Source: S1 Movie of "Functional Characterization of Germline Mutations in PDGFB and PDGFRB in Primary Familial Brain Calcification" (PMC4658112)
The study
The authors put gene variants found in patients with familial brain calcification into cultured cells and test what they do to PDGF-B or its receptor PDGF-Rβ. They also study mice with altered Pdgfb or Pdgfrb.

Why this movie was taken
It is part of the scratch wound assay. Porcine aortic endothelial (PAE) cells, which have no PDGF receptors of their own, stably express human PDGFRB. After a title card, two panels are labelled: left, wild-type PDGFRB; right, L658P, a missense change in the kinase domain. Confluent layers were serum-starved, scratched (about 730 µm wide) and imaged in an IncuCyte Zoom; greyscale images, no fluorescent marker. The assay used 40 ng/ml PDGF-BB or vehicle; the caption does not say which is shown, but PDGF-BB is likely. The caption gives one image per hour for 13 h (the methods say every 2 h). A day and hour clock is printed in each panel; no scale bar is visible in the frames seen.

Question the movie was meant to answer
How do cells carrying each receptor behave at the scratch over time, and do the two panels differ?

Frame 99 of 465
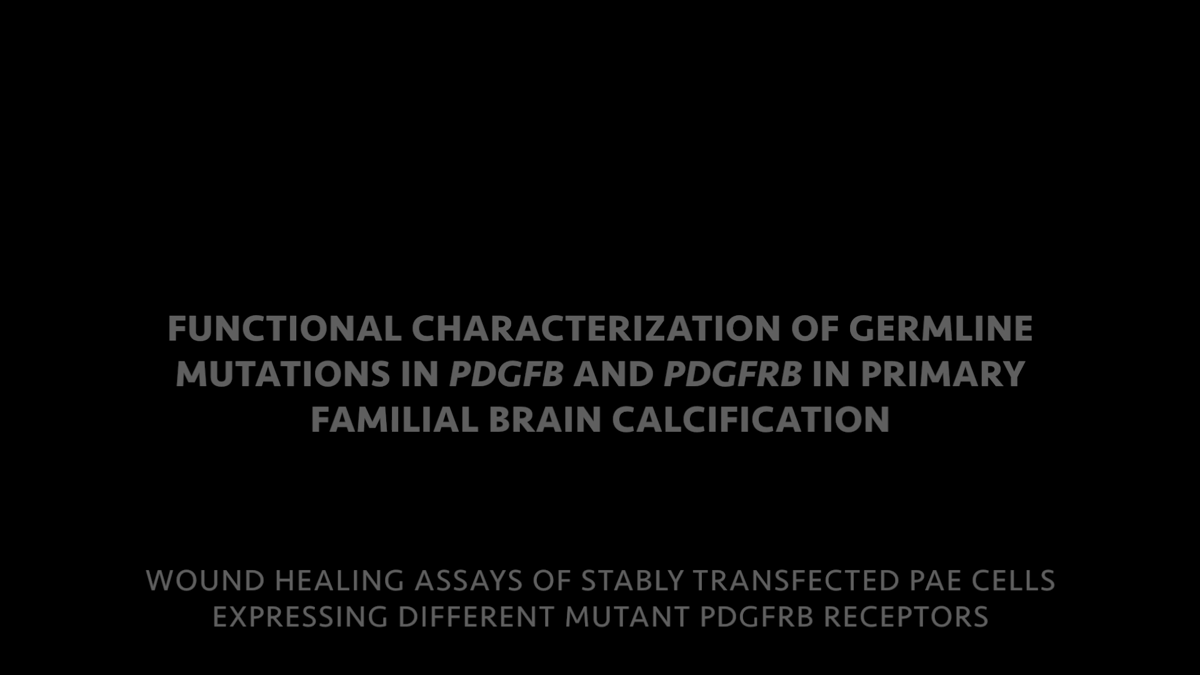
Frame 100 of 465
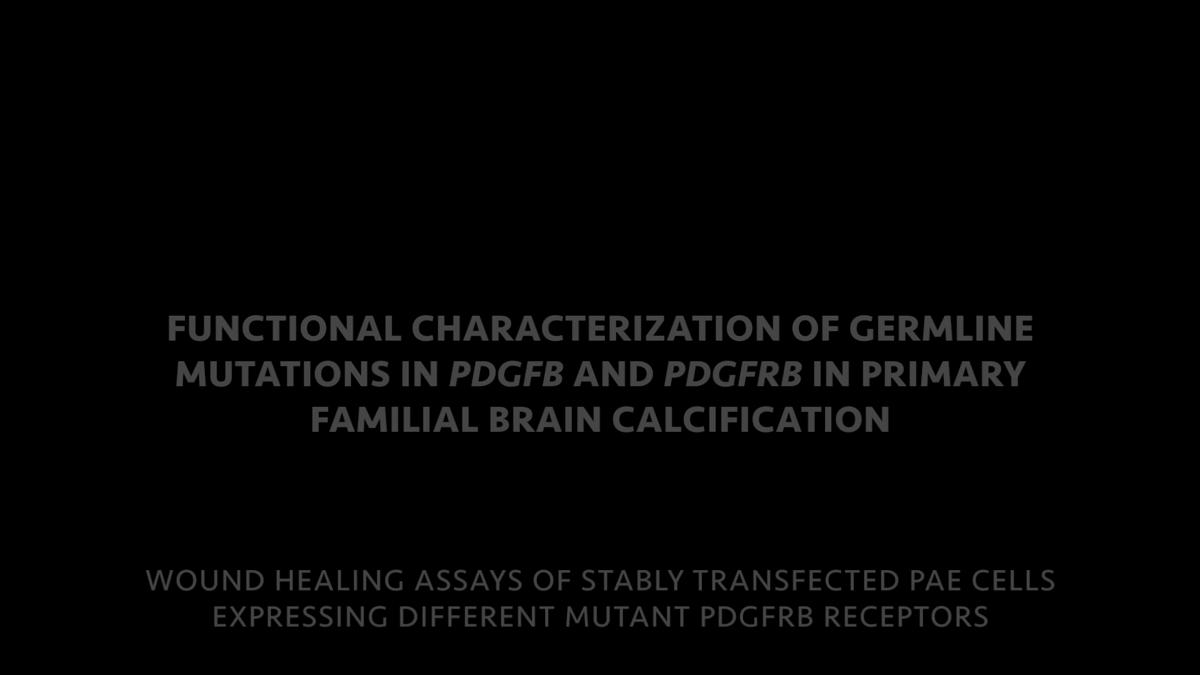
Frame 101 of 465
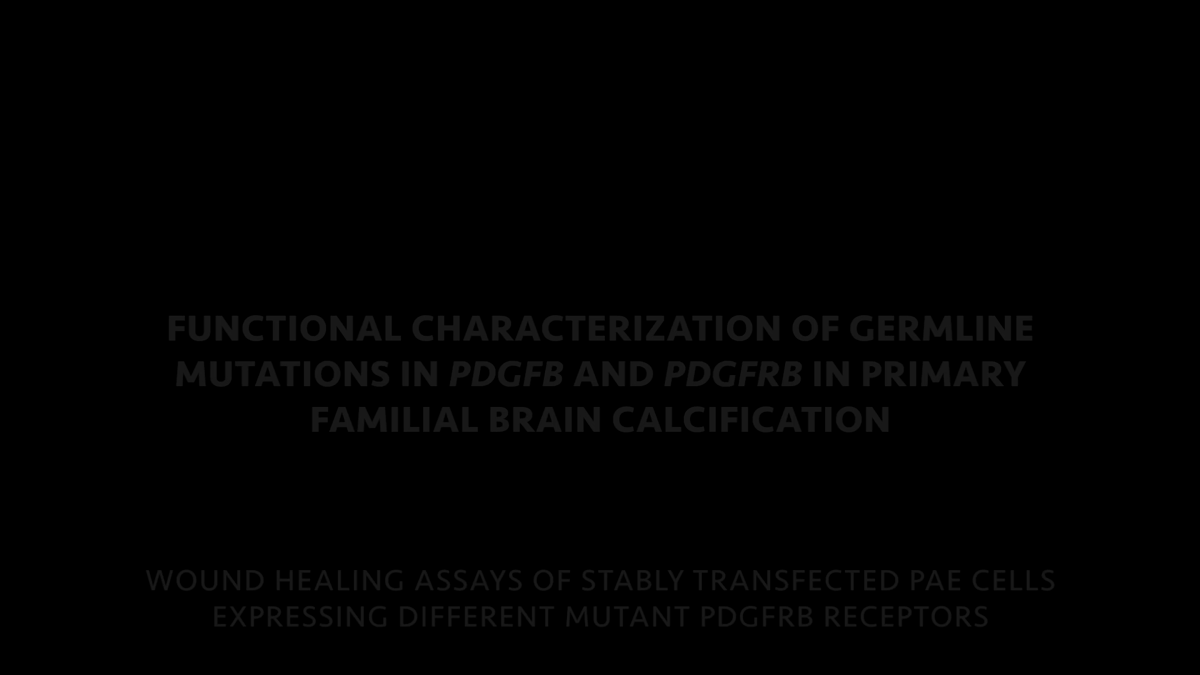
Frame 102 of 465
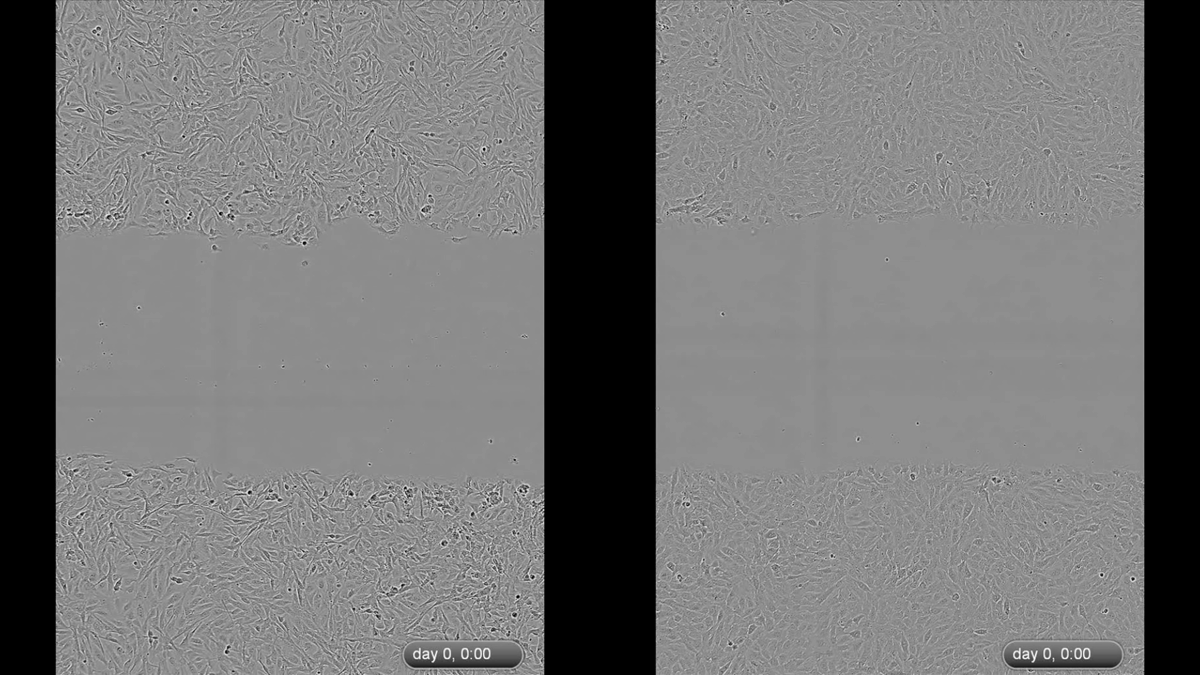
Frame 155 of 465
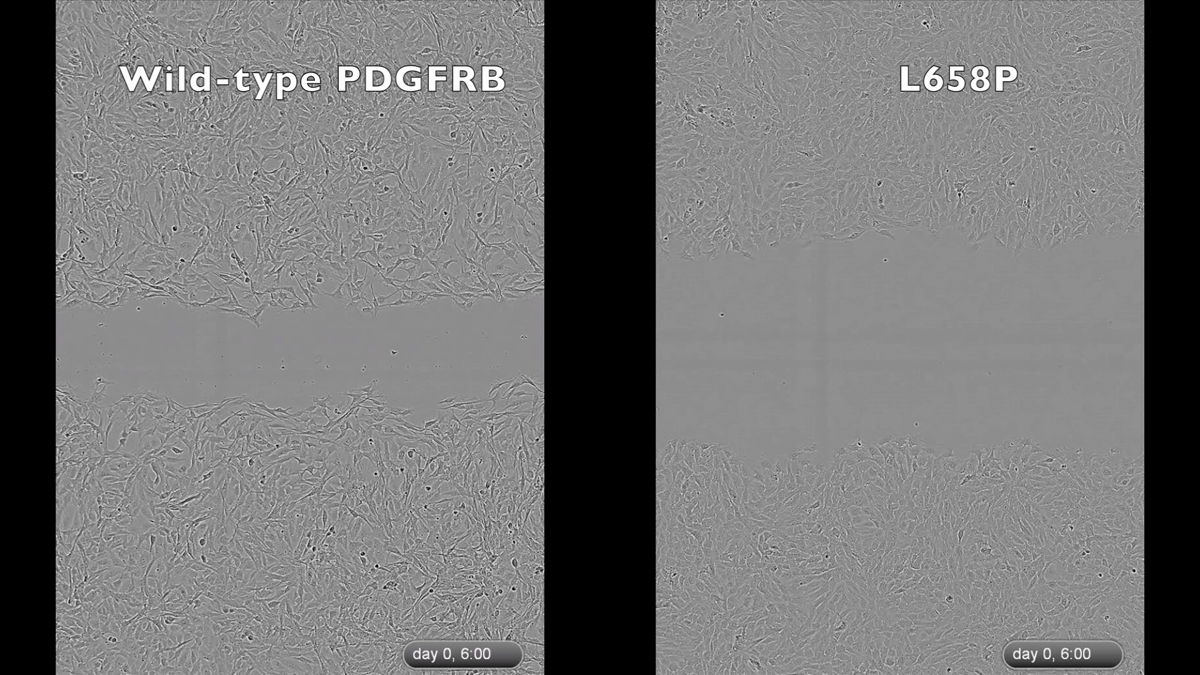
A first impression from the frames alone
Wild-type leading cells advance fast while lying along the wound edge, partly as end-to-end chains. Seen: from about 3 h many leading wild-type cells have their long axis parallel to the cut, while both edges keep moving into the gap at roughly 35-40 µm per hour (calibrated on the 730 µm scratch). Some thin cells appear joined tip to tip along the front. Established: migrating edge cells usually elongate or protrude in the direction of travel. Inference: cells may advance sideways from a long flank, may be held by a tensile chain along the front, or may turn and swap places between hourly images. The background does not explain this geometry.

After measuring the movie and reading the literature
Front cells lie along an advancing wound edge
In one scratch wound of cells with a working PDGF receptor, about 70% of the elongated shapes counted at the front (105 of 147) lay along the wound edge while that edge kept advancing, but hourly pictures cannot show whether individual cells travel sideways or keep turning between pictures.

When a cell sheet closes a scratch, front cells are usually pictured pointing into the gap. In this well of PAE cells with wild-type PDGFRB, most do not. The first reader's geometry and speed hold; the chains do not, and sideways travel of individual cells is not shown.

The tests that would decide the mechanism come first, because they are missing or went against it. Following identified cells needs images every few minutes. With hourly stills I could match only 24 of 85 parallel wild-type ridges to the next still, near a third of what the same method achieves in slow L658P (39 of 50). One leader recognisable by a carried particle changed from pointed to spread while advancing about 45 px. A texture score for flank protrusions did not favour wild-type.

What is seen: the wild-type edges advance about 36-38 µm/h against 9-10 µm/h in L658P. Of 147 elongated ridges at the wild-type front over 3-7 h, 105 lie within 30 degrees of the scratch axis and 10 beyond 60; the bias is present in 16 of 16 positions along the two edges. In L658P the counts are 57 and 51 of 149, and 9 of 16 positions. Boundary geometry alone does not give it: the same contour pushed into the bulk yields no order (-0.04). The layer is about 50 µm deep and robust to seven settings. Its start is uncertain, as the 0 h value depends on settings.

The edge moves on under parallel ridges: 81 of 106 sit where it advanced briskly before and after, and angle does not predict the next hour's advance. Parallel ridges did follow slightly slower advance. End-to-end contacts are at chance, whereas synthetic chains are detected.

Two explanations remain close: broadside crawling led by the free flank (about 45%), suggested by arcs and spikes seen by eye and by PDGF-induced ruffles in Fig 6A-B; and turning or exchange between stills (about 35%). Receptor dependence is untested: two clones, one well each, and the lines differ in closure even unstimulated (Fig 6D).

The paper reports closure and its rate, not orientation, in the passages and panels examined. Travel across the long axis is known in other settings; a vibration study found the reverse association. What is left as new is this one measured case.

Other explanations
1. Turning and exchange between stills: cells point forward, move, then lie along the edge (about 35% as main cause, very likely a contributor). For: 61 of 85 parallel WT ridges are not recognisable an hour later, while 39 of 50 L658P ridges are; the particle-carrying leader changes shape. Against: only 10 of 147 front ridges lie beyond 60 degrees, so forward-pointing phases would have to be brief; next-hour advance does not depend on angle, but with only 10 perpendicular ridges this is weak.
2. Passive alignment of spindle cells at a free boundary (about 10% alone, may add). For: layer only about 50 µm deep. Against: L658P front shows no clear bias, but those cells are less spindly and slower, so not decisive.
3. Tensile chain or cable (about 6%). Against: tip contacts equal chance with a synthetic control that is detected. Tension itself is untested; a cable without tip contacts is not excluded.
4. Measurement artefact (under 5%). Shifted contour, L658P panel and seven settings do not reproduce it. First structure-tensor pass was contaminated by panel borders and is discarded.
Dependence on kinase activity or PDGF-BB: untested. The panels are separate stable clones, one well each, no vehicle movie, and unstimulated WT also closes faster than unstimulated L658P in Fig 6D (about 59% vs 36%), so the lines differ without added ligand.

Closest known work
Nearest opened: PMC12193095 (passages). Same: states that many cell types align their long axes perpendicular to an electric field while galvanotaxing, and models cells perpendicular to their velocity. Differs: a model, electric field, no scratch, no PDGF. Left as new: an edge-parallel front row measured in one scratch well of PDGFRB-expressing endothelial cells, weak or absent in one kinase-mutant well.
PMC6050267 (opened): keratocyte stress fibres almost perpendicular to migration. Differs: single fish cells.
PMC9794538 (opened): orientation at a 3T3 scratch margin; control isotropic, irradiated cells oriented toward the wound, plus a 0 degree peak assigned to cells near the margin. Same: orientation at a scratch. Differs: fibroblasts, light, no link to advance.
PMC7481772 (opened): with vibration, nuclei orthogonal to the gap when migration is faster, parallel when slower. Opposite association.
PMC4776176 (opened): endothelial leaders with lamellipodia joined to followers by peripheral actin cables; no edge-parallel orientation in the passages read.
PMC8064576 (opened, no keyword match). PMC2112998 (not in the open collection, a check, unread).

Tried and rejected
Structure tensor by distance: spoiled by panel borders and by closure. Centroid-distance count: biased toward parallel (WT null 0.25), replaced by nearest-point distance with a shifted-contour null. Chain test: negative, synthetic positive control. Flank-spike texture: does not support WT spikes, confounded by contrast. Pause test: no link to next-hour advance; weak opposite link to the previous hour. Hour-to-hour matching: succeeds in L658P (39 of 50), mostly fails in WT (24 of 85), displacement uninformative. Ordinary bootstrap replaced by block bootstrap. Replay after frame 221 not counted. Ten searches found no PDGF-driven edge-parallel endothelial front; titles and abstracts only.

